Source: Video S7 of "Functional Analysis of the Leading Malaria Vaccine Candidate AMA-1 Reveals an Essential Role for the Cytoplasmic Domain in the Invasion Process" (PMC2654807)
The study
The authors investigate AMA-1, a transmembrane protein of the Plasmodium falciparum merozoite (the form that invades red blood cells). They use tagged and mutated AMA-1 in transgenic parasites, and film live parasites with and without R1, a strain-specific peptide that binds the AMA-1 ectodomain and is used to inactivate AMA-1 in 3D7 parasites.

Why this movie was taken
It is one of the recordings made with R1 peptide (100 µg/ml), for comparison with recordings made without it. Live P. falciparum parasites and human erythrocytes are filmed in diluted culture at 37°C and 5% CO2. The parasites are 3D7 or 3D7 expressing 3D7-type AMA-1-GFP; the caption does not say which. It is a single greyscale panel with no fluorescent marker shown. The printed clock runs from 0 to 149 sec, with about 150 distinct images (about 1 s apart). There is no scale bar, and nothing is labelled apart from the clock.

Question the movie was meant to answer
With R1 present, how do merozoites behave at the erythrocyte surface, and does the shape of the erythrocytes they contact change over time?

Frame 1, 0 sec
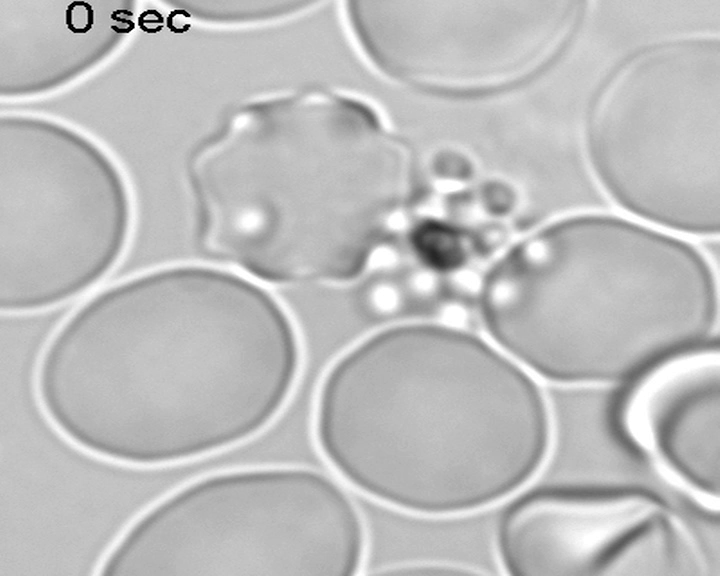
A schizont has recently ruptured, and its daughter merozoites are only now dispersing among uninfected erythrocytes. The dense dark clump at the centre is the hemozoin crystal left in the residual body, and about a dozen small refractile merozoites still crowd around it. Normally, a merozoite touches a red cell, deforms it, and reorients its apical end onto the membrane. Rhoptry neck (RON) proteins inserted into the host membrane then bind AMA-1 on the parasite to form the tight junction, through which the actomyosin motor drives it inside within tens of seconds. In other recordings the host often crenates (echinocytosis) after invasion and later recovers. R1 occupies the AMA-1 ectodomain, so the film asks which of these steps survive without AMA-1 function.

Already, two merozoites sit against the near edge of the erythrocyte to the right of the residual body, whose outline is still smooth. The cell on the other side is scalloped, with merozoites at its near border and a bright body over its opposite side that could be another merozoite or a membrane bump seen end-on. Its smooth neighbours make a general osmotic effect unlikely. In other work, echinocytosis begins tens of seconds after contact (PMC4344246), yet these merozoites are still clustered, so this cell was probably an echinocyte before the rupture; earlier parasite contact cannot be excluded. No internalised parasite is evident.

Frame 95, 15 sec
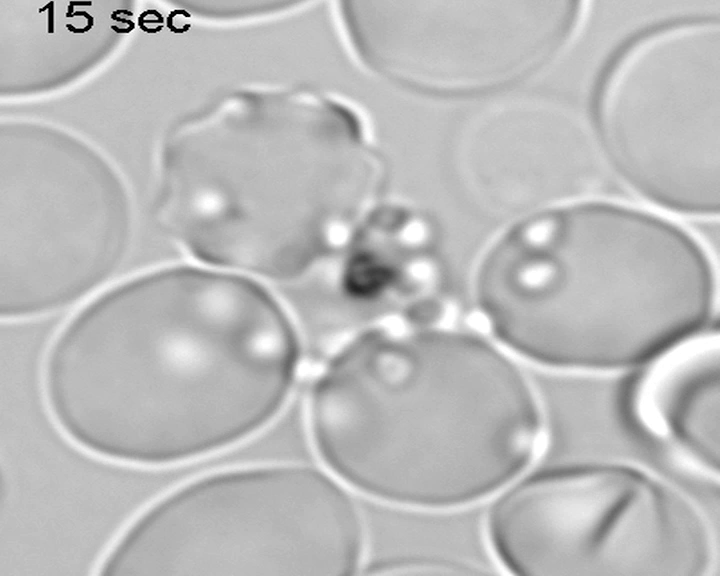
The merozoites are leaving the residual body and binding several erythrocytes at once, so R1 has not prevented first contact, which relies on surface proteins other than AMA-1. By 15 sec, merozoites lie over both smooth cells below the hemozoin as well as the cell to its right, where two now sit further in from the edge. Seen in projection, these are probably on the surface, and none is convincingly internalised.

The cell just below the residual body shows active deformation: about 10 sec, its membrane folds into a sharp notch beside one merozoite, then rounds out within a couple of seconds as a merozoite appears over that region. The parasite is probably pulling on the membrane through EBA/Rh ligands and its actomyosin motor, steps that other work places before the AMA-1–RON junction.

The scalloped erythrocyte stays scalloped while its smooth neighbours recover or remain smooth. Its bright body travels with the drifting cell, so it is attached or part of the membrane.

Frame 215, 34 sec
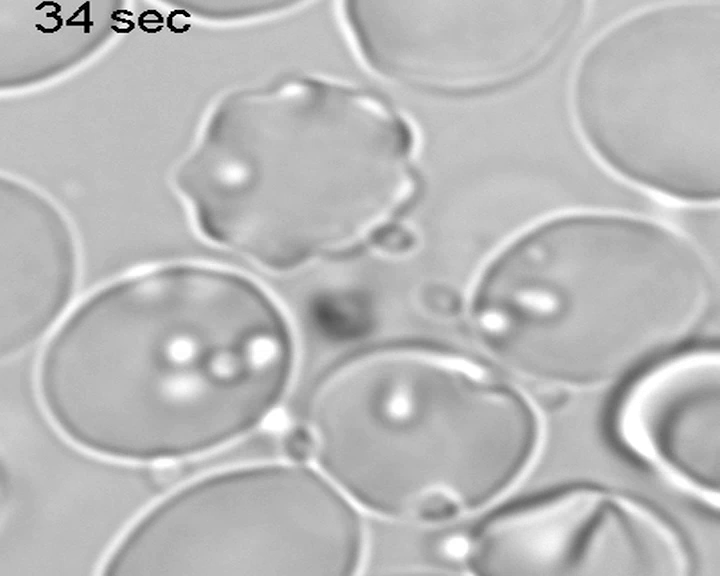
The merozoites have now left the residual body, and the hemozoin lies almost bare, but they are binding and deforming host cells without entering. On the erythrocyte just below, binding is reversible: the merozoites over its face are gone by about 24 sec, and others then settle on it. Its membrane buckles along the side facing the left-hand cell at about 31 sec. By 34 sec that side is smooth and a new groove lies along the border facing the right-hand cell. Such brief, shifting folds fit merozoites gripping and pulling through AMA-1-independent ligands, then failing to commit to a junction, though cell-cell contact could contribute.

Several merozoites gather over the left-hand cell, yet it stays smooth, so contact alone does not crenate a host this quickly. The echinocyte is still scalloped, now clearly around most of its margin. One merozoite has held to its near edge since about 18 sec without entering, probably stalled before a functional junction, although this time is too short to prove a block.

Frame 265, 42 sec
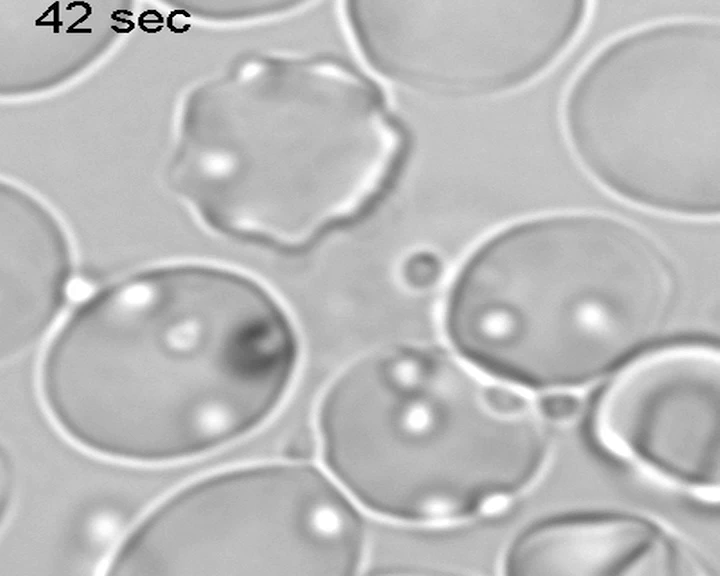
The merozoites keep settling on and shifting over their hosts, with no clear entry. The one at the echinocyte's near edge since about 18 sec is still visible at 40 sec but not at 42 sec. It had already faded at 36-37 and 39 sec and sharpened again at 38 sec at the same place, so this may be a change of depth or focus as easily as release. Either way it has stayed about 20 sec without entering, longer than entry normally takes. The host stays scalloped.

On the erythrocyte just below, the groove facing the right-hand cell holds a merozoite by 37-38 sec. A shallow fold runs inward from it at about 39 sec and then relaxes, leaving the parasite at the margin, partly within the cell's outline. This looks like parasite pulling on the membrane, but pressure between the two cells or early entry cannot be excluded. A second merozoite joins the one already over this cell, and others reach more distant cells. The contacted smooth hosts have not crenated. The hemozoin drifts over or under the left-hand cell, probably passively.

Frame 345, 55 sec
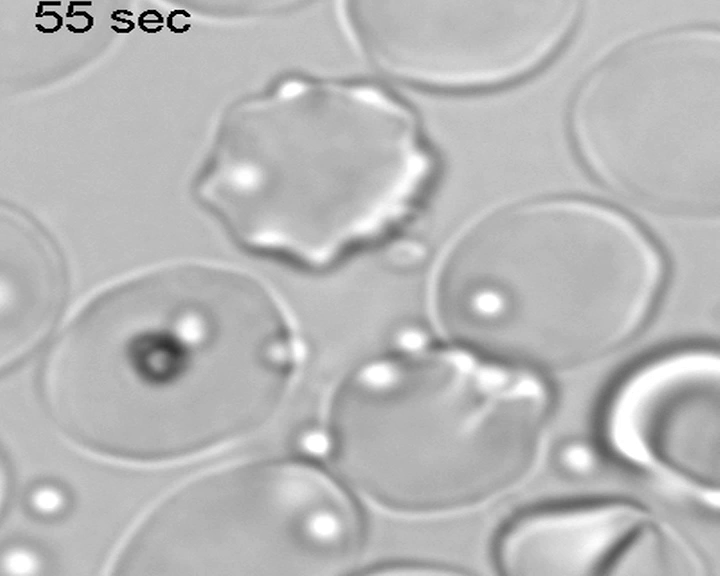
The erythrocyte just below is now being deformed more persistently, so the parasites' grip still works with R1 present. Around the merozoite in its groove, the membrane first peaks at the corner at about 48 sec. Creases then run inward from about 50 sec, and by 55 sec they have spread into several folds along the border facing the right-hand cell. Unlike the earlier folds, these last at least 5 sec. They probably reflect continued motor-driven pulling, though local crenation is beginning to be a possibility; the opposite margin is still smooth.

On the left-hand cell, a merozoite moves from beside the hemozoin to the edge, and by 53-55 sec it straddles a small dent there. This could be a stalled attempt or early entry, so internalisation remains unproven.

Elsewhere one of the two merozoites on the right-hand cell departs, so binding there is reversible. A body is back at the echinocyte's near edge at 43 sec and again at 48-51 sec, then blurs from 52 sec. Because it returns to the same site, it may be one merozoite held there and passing through focus, though a second parasite drifts nearby and exchange is possible. The echinocyte has not recovered; its sharper points at 55 sec may partly reflect a focus shift.

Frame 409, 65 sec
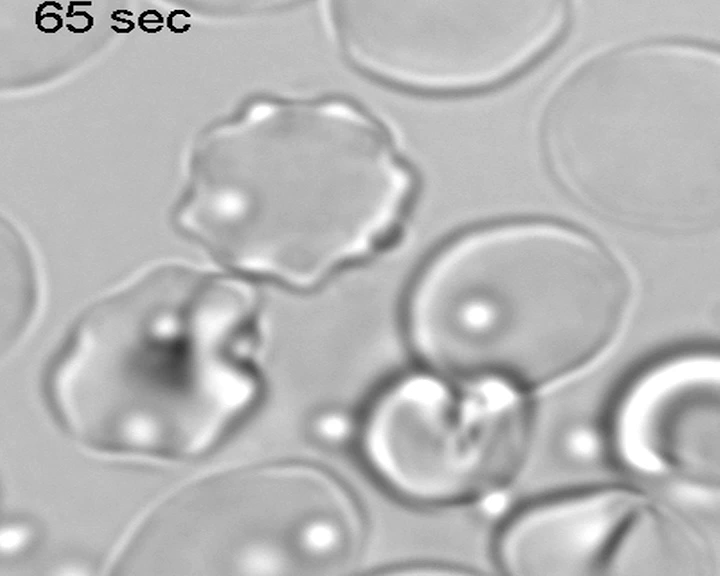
Two contacted erythrocytes now go from local denting to whole-cell distortion, so with R1 present the parasites can still provoke a strong host response. On the left-hand cell, the dent under the edge merozoite deepens at 58 sec. Stiff angular folds flank it by 60-62 sec, and by 65 sec even the far margin is uneven. This could be early crenation, but strong parasite-driven deformation can also distort borders far from the contact (PMC4344246).

On the erythrocyte below, the creases gather from about 60 sec into a cleft centred on the merozoite. The cell then contracts in outline and is deeply infolded by 65 sec. It may be cupping, losing volume, or both. In other work, blocking Rh5-basigin stops echinocytosis but blocking AMA-1-RON2 with R1 does not, so its trigger lies upstream of the junction (PMC4344246); a host response here is therefore no sign of entry. The cleft obscures the parasite, so entry cannot be judged.

The right-hand cell keeps a merozoite over it yet stays smooth, so mere contact is insufficient. The echinocyte remains scalloped and now touches the left-hand cell, perhaps adding slight mechanical distortion.

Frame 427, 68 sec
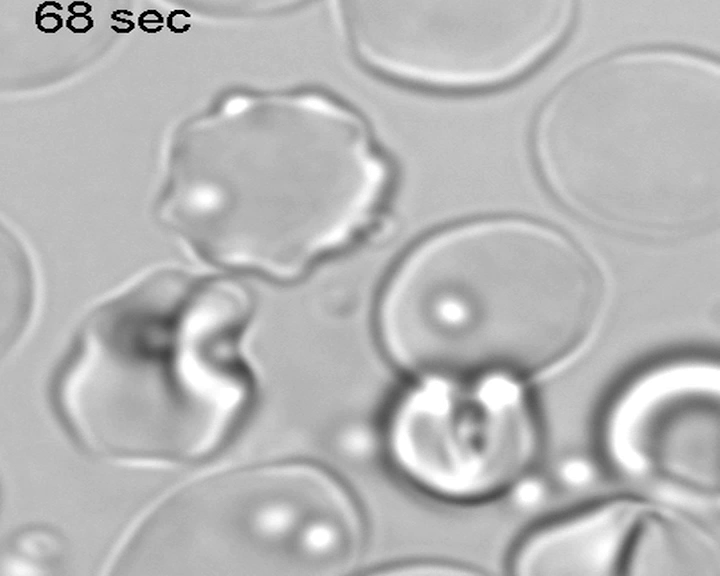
The erythrocyte below the right-hand cell is closing around its cleft, a strong host-membrane response that persists with R1 present. Within a second the loose creases become a loop around a small granular body, probably the merozoite, and by 68 sec two thick lobes flank it in a dark-rimmed pocket. The cell also narrows and rounds, most simply by cupping, although tilting or volume loss could add to this. Wrapping can hold a parasite deep within the outline without a sealed vacuole, so its position does not prove entry.

The left-hand cell likewise curls more deeply around its edge merozoite, but its lower far margin smooths, which favours reversible buckling over spreading crenation for the unevenness seen there at 65 sec. Another merozoite over this cell fades from view, having detached or left focus. The right-hand host remains smooth beneath its merozoite, and the echinocyte stays scalloped.

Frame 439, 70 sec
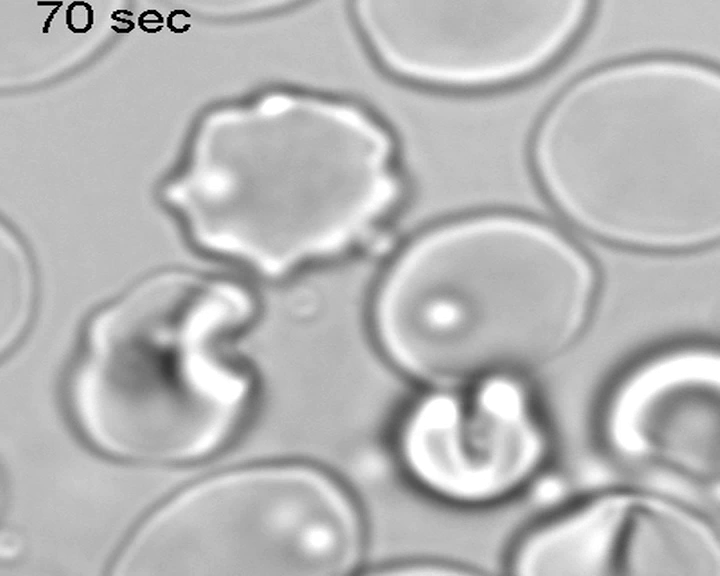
The two deformed hosts keep their grip-like folds, but these now look like open cups rather than closed compartments. On the erythrocyte below the right-hand cell, the loop of 68 sec resolves by 70 sec into a deep U whose mouth faces its neighbour, with a faint granular body still between the two thick lobes. An open mouth fits host membrane folded around a parasite held outside, and so weakens the case for completed entry, though the focus shifts over these seconds and could change how the pocket looks.

The left-hand cell likewise keeps a rigid C-shaped indentation while most of its remaining margin rounds out, so its strain is concentrated at the contact rather than spreading as crenation. The small body in that notch fades by 69 sec; it may have moved deeper, detached or left focus. The echinocyte remains spiculated, with a small refractile body, possibly a merozoite, at its edge beside the still largely smooth right-hand cell.

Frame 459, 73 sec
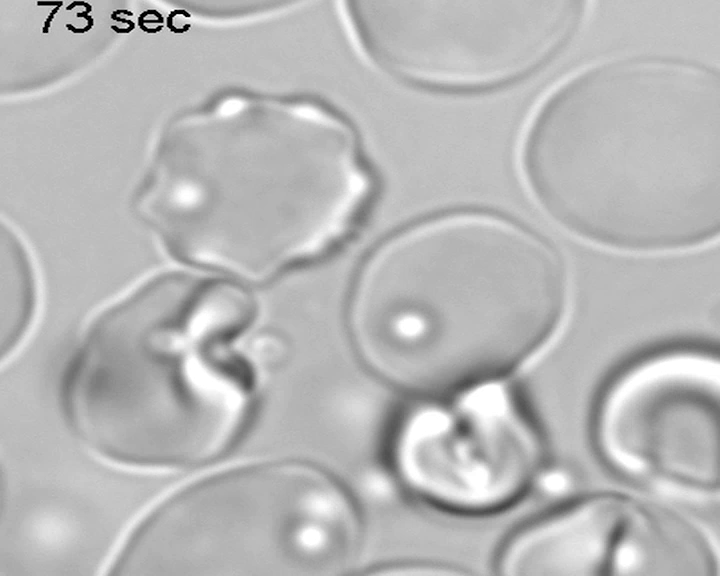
The lower erythrocyte's open cup is folding shut, so its membrane response to the parasite continues with R1 present. Within a second of the 70 sec U, its two lobes pinch together at the mouth, and the pocket becomes a crooked slit with a bright inner ridge. This shape holds to 73 sec with only small changes. The focus jumps at 70-71 sec and may exaggerate the speed, but the lasting shape argues for real folding. Closed lobes could simply hide a merozoite gripped outside; the granular body is no longer distinct, so this is not evidence of entry.

The left-hand cell's C-shaped notch also tightens into a twisted fold, while its outer margin stays smooth, again placing the strain at the contact. A small ring-like body moves from the medium to the mouth of this fold by 73 sec; it could be a merozoite or debris.

The right-hand cell remains smooth with its merozoite still over it, and the echinocyte remains scalloped.

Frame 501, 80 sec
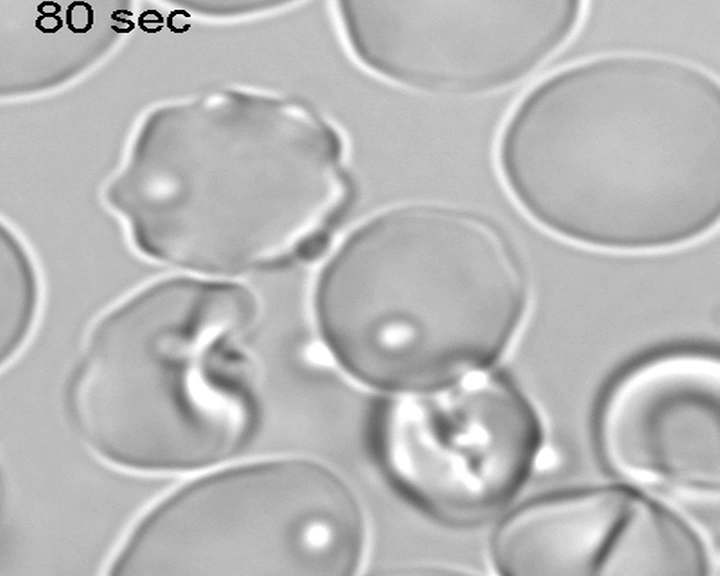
Merozoites still attach and release, but the host folds outlast individual contacts. The ring-like body at the left-hand cell's fold sharpens into a refractile, merozoite-like particle at 74 sec and is free in the medium by 75 sec; its ring shape was probably defocus. The fold keeps its twist through 78 sec, so it does not need that body, though another parasite may be hidden inside. By 80 sec the fold looks slacker, partly with a focus change. The hemozoin that had lain over this cell slides off its far margin at 74 sec without relaxing the fold, so it was probably not what bent the cell. A refractile body like the released one is at the right-hand cell's edge by 80 sec, possibly the same one re-binding; this host stays smooth.

The merozoite over the right-hand cell turns from round to oval at about 78 sec, probably tilting on the surface without entering.

The lower erythrocyte's slit breaks into a tangle of ridges, and its outline broadens slightly and becomes more angular. This fits partial unfolding or tilting, not further shrinkage; no enclosed parasite can be identified. The echinocyte has not recovered, and from 75 sec a distinct dark body, probably a merozoite, stays at its near edge without entering.

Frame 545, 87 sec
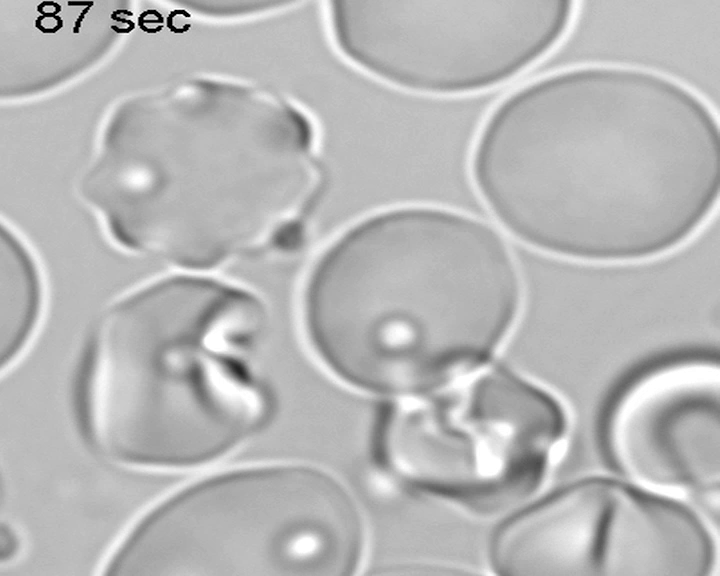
The merozoites remain mobile on host surfaces with R1 present. The one at the right-hand cell's edge slides along the margin by 82 sec. A body, probably the same one, then passes the resident merozoite and appears on its other side at 84 sec, with a faint body near the cell border by 87 sec. This could be gliding or loosely tethered drift, but sideways travel argues against commitment to a junction there. The host stays smooth and its resident merozoite holds on.

The lower erythrocyte's tangle first gathers into a V-shaped ridge, then at 85 sec the cell abruptly spreads and becomes angular, with a corner beside the merozoite on its outer margin. Partial unfolding or tilting fits better than continued shrinkage; that merozoite may also be pulling.

The left-hand cell's fold opens into a two-lobed notch while its opposite margin straightens by 87 sec, so strain again reaches across the cell, without clear spicules. The echinocyte stays scalloped, and no entry is evident.

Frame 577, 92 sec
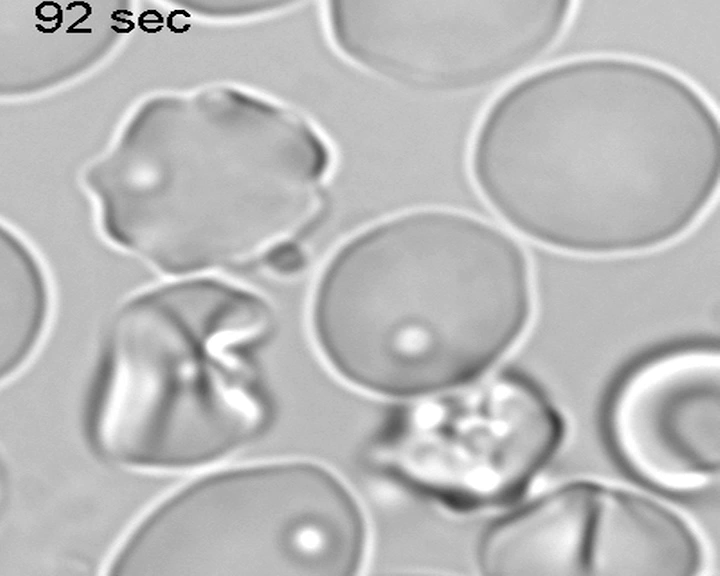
The lower erythrocyte is passing from folding into what looks like true crenation, so a strong host response develops with R1 present and without visible entry. Its broad V-shaped ridge breaks up from about 90 sec, and by 92 sec many small knobs cover its face and its margin is pointed. Knobs spread beyond the original cleft fit echinocytosis better than local pulling, so the unfolding I favoured at 87 sec was at most a transition. Calcium entry or membrane-area imbalance could drive this; neither is measured here. The merozoite on its outer margin shifts toward the lower neighbour by 91 sec, sliding or carried as the host turns, and remains outside.

The left-hand cell keeps its notch, but creases now radiate from it and the opposite margin bends inward: strain spreads across the cell, still without spicules. The central spot could be a merozoite or where the folds meet.

The right-hand cell stays smooth beneath its resident merozoite, while the faint body near its border is no longer seen. The echinocyte's upper margin looks less scalloped, but tilting could explain that; recovery is unproven.

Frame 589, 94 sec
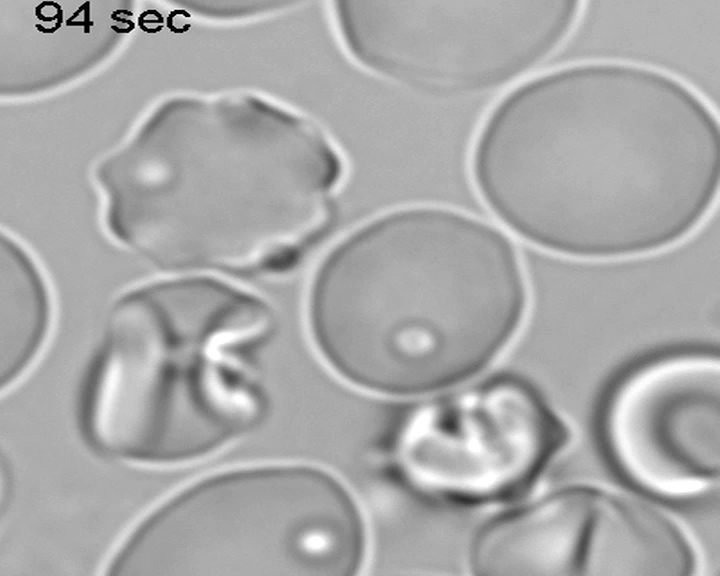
The lower erythrocyte is still remodelling strongly, but its small knobs do not stay fixed as mature spicules would. They merge into crossing ridges at 93 sec and, by 94 sec, into broader lobes around a dark pocket, while its margin stays pointed. This weakens my 92 sec reading of true crenation: some knobs were probably fold crossings, although defocus and tilting could also merge them. The host remains compact, so it has not recovered, and the pocket alone does not show a parasite inside.

The left-hand cell's creases rearrange into two opposed folds that nearly meet at its centre. The central spot dims as they separate slightly, which favours a fold junction over a merozoite. Its notch persists, so tension still seems to bend the whole membrane without spicules.

The right-hand cell remains smooth beneath its resident merozoite. At the still-scalloped echinocyte's edge, a dark body flattens along the margin; it may be a tilting merozoite or a membrane projection. No entry is evident.

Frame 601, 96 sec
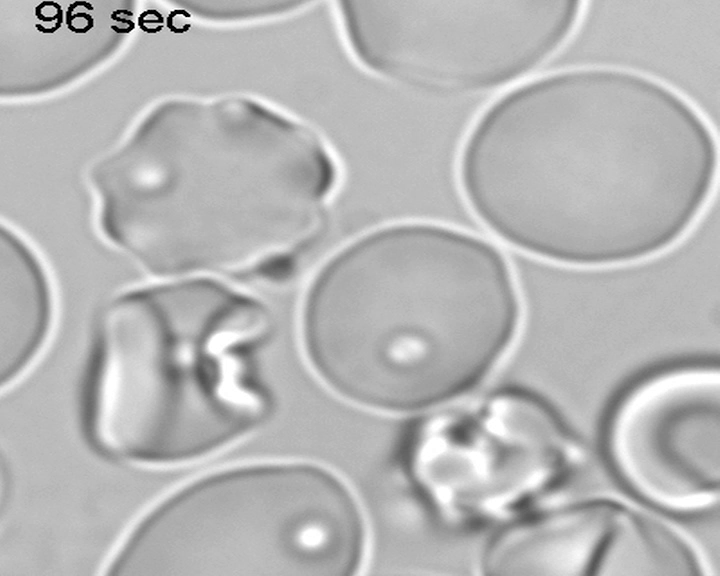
The lower erythrocyte stays compact and continues to remodel, without relaxing toward a smooth disc. Its outward point narrows to a small projection at 95 sec, and by 96 sec a bright knob sits there while several small knobs stand out again across its face. Their return keeps crenation plausible, but such fast changes also fit folds tilting through focus. The dark pocket keeps its place among the lobes throughout, so it is probably a stable infolding; whether it holds a merozoite remains unresolved.

The right-hand cell's resident merozoite looks round at 95 sec and oval again at 96 sec, consistent with rocking on a flexible attachment rather than being drawn inward. Its host stays smooth.

The left-hand cell holds its opposed folds and notch. Its central spot turns bright by 95 sec with little movement of the folds, so its earlier dimming was not good evidence against a merozoite. The echinocyte remains scalloped, and no entry is evident.

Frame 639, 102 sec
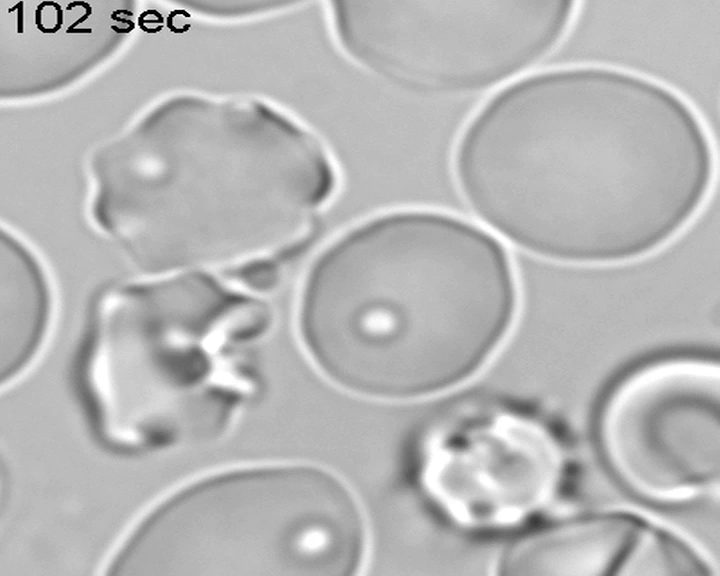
The lower erythrocyte is now crenating convincingly, so with R1 present a host can reach full echinocytosis without visible parasite entry. Its angular outline rounds up from 97 sec as the outward point shrinks. Short projections appear on the side away from the left-hand cell by 99 sec and ring most of the margin by 101-102 sec. Spicules this regular and far from the cleft point to a whole-membrane change, so my doubt at 94 sec was too strong. In other work, echinocytosis survives R1 and also calcium chelation inside the host, and rhoptry material entering the outer membrane leaflet is the proposed cause (PMC4344246); nothing here measures it. The dark pocket has shrunk to a small spot, which could be a remnant fold or a hidden merozoite.

The left-hand cell may be following: its opposed folds collapse into a dark centre by 99 sec, and by 102 sec small bumps roughen its far margin and lower corner.

The right-hand cell's resident merozoite shifts sideways across its still-smooth host, favouring loose surface attachment. The echinocyte has not recovered; the body at its edge turns rounder and paler, perhaps by tilting or defocus.

